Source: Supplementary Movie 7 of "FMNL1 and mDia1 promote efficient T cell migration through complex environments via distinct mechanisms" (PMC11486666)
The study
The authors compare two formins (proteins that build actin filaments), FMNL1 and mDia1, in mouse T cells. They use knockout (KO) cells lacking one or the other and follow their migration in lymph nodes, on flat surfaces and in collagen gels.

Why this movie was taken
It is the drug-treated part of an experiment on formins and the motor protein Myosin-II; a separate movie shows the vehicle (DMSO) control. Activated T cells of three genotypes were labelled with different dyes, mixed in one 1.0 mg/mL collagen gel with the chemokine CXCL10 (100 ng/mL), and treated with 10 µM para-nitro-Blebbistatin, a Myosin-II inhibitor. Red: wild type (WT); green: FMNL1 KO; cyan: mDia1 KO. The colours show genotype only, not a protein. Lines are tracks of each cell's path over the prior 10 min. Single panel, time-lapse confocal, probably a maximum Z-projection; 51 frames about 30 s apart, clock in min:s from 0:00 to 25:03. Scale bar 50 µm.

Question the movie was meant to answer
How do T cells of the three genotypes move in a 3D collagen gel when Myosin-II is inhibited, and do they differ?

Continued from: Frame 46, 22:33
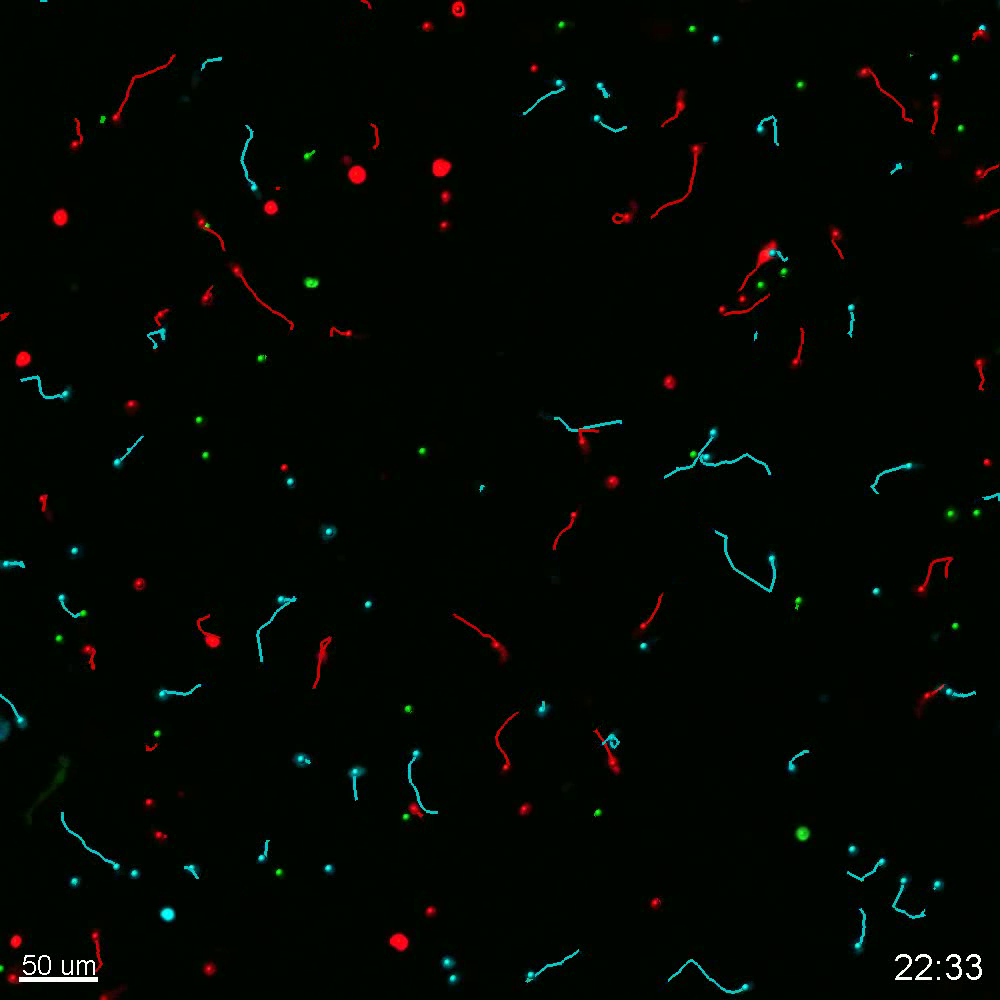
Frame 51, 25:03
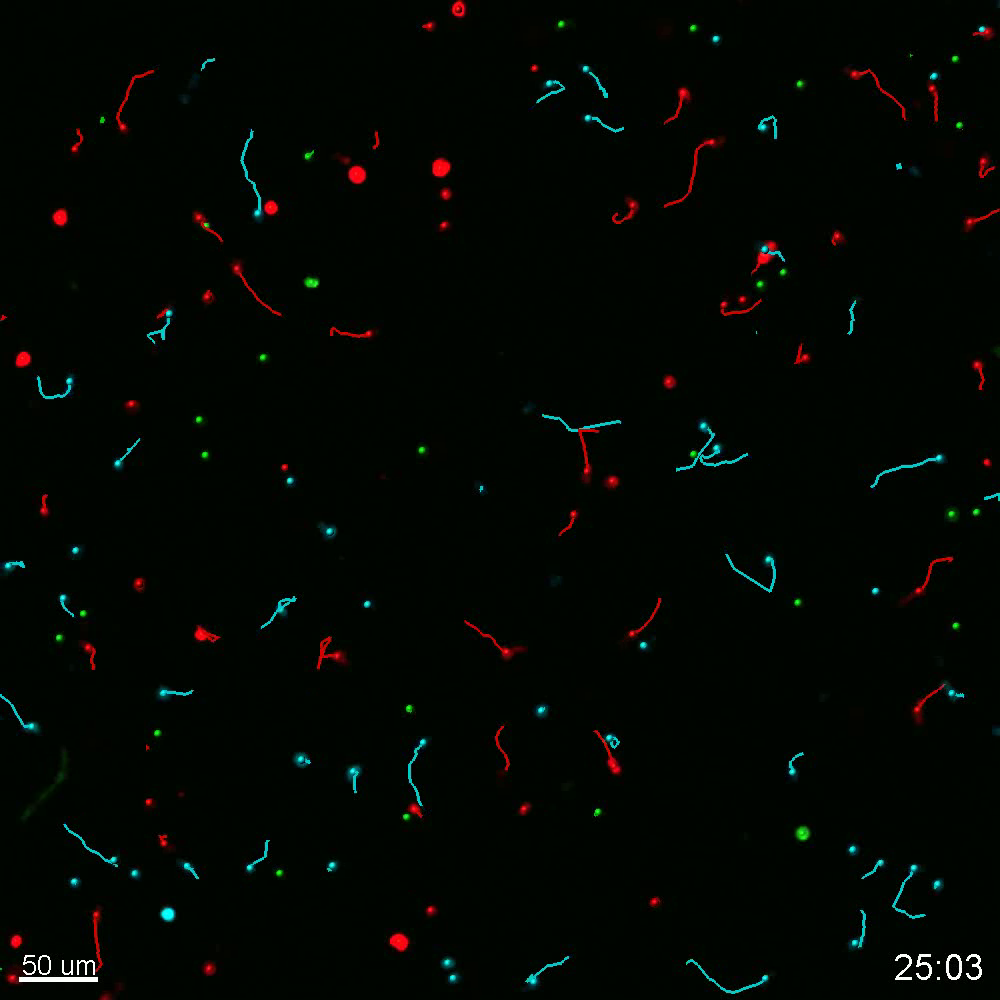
Wild-type and mDia1 KO cells keep crawling to the end under Myosin-II inhibition, and the fastest of each cover nearly 20 µm in 2.5 minutes (7-8 µm/min), so the fastest cells of neither group show an obvious slowdown. The wild-type cell that branched off its mDia1 KO neighbour's path now runs straight on its own route. Another wild-type body moves along a faint process it had already extended, which again fits a front built by actin assembly with the body following, and a third turns sharply and shifts a short way.

FMNL1 KO cells still shift by only a few micrometres, while the two mDia1 KO cells beside one of them keep moving. The dim, untracked FMNL1 KO body stays stretched over roughly 50 µm with little net travel. If it is a T cell, loss of FMNL1 does not prevent elongation, and the failure may lie in bringing the body forward.

Under this drug, FMNL1 therefore appears far more limiting than mDia1. In the separate vehicle control, FMNL1 KO cells do crawl, about half of those tracked moving more than 10 µm within 10 minutes, so the near-arrest here is not a fixed property of cells lacking FMNL1. It probably appears because Myosin-II is inhibited.

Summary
Activated T cells crawl through collagen by coupling actin-driven extension of the front to movement of the body and nucleus, with Myosin-II normally contracting the cortex and rear. With Myosin-II inhibited, many wild-type and mDia1 KO cells still crawl, so actin assembly probably supplies most of the drive, although residual myosin activity is possible. By 3:30 more mDia1 KO than wild-type cells have moved, but from about 10:30 the two genotypes look broadly alike. Their fastest cells cover about 5-8 µm/min throughout, with no clear trend, and with pauses, restarts and sharp turns. Several cells extend a faint process before the body follows (around 5:00, 18:00 and 22:30). A three-pronged wild-type cell resolves to one axis by about 12:00, and another repolarises around 14:30, so retraction and front rebuilding persist. FMNL1 KO cells make only a few short moves, mostly before about 9:00, and then stay nearly fixed, even while cells of other genotypes pass close to them.

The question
The movie answers this clearly for the comparison under drug. Wild-type and mDia1 KO cells migrate similarly, whereas FMNL1 KO cells barely move: within a 10-minute window 28 of 69 wild-type and 33 of 65 mDia1 KO tracks exceed 10 µm, but only 1 of 28 FMNL1 KO tracks. The 7:00, 13:31, 19:32 and 25:03 frames show this: long trails belong to the first two genotypes, and FMNL1 KO trails are short or absent. The 7:00 frame also shows a few FMNL1 KO cells making short moves, so at least those are alive. The separate DMSO control supplies what this movie alone cannot. There, measured the same way, 35 of 64 wild-type, 50 of 74 mDia1 KO and 21 of 42 FMNL1 KO tracks exceed 10 µm. The drug therefore goes with at most a modest loss in the first two genotypes and a near-arrest of FMNL1 KO cells, which suggests that FMNL1 and Myosin-II can partly stand in for each other and that mDia1 cannot replace FMNL1. These are two single movies with automated tracks, and the two formins' biochemical roles are not imaged. Small speed differences would need replicate track statistics, including cells that leave the imaged depth.

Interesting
First, several wild-type and mDia1 KO cells send out a process minutes before the body advances. Moving the nucleus may be the slow step without contraction. In other work FMNL1 builds actin at the back of T cells that helps the nucleus through tight spaces [PMC7308091], which would fit the FMNL1 KO arrest. I am moderately confident of the sequence and unsure of the cause. Nuclear and F-actin reporters, with gels of different pore size, would test it.

Second, some FMNL1 KO cells can extend but hardly travel. Two hold out a process for minutes and then follow it only 5-10 µm, and one dim, untracked body lengthens from about 30 to about 50 µm by 13:31 and stays there. FMNL1 loss may spare extension but block body translocation. Confidence is moderate for the two short movers and low for the long body, which is a single object and may not be a T cell. Viability dye and high-resolution F-actin imaging of many FMNL1 KO cells would help.

Third, several very bright, round wild-type cells stay fixed throughout, while other bright wild-type cells move. They may be dying, dividing or heavily dye-loaded, and would lower the apparent wild-type motility. I am confident they are still, but not why. Viability and cell-cycle markers with dye swaps between genotypes would tell.

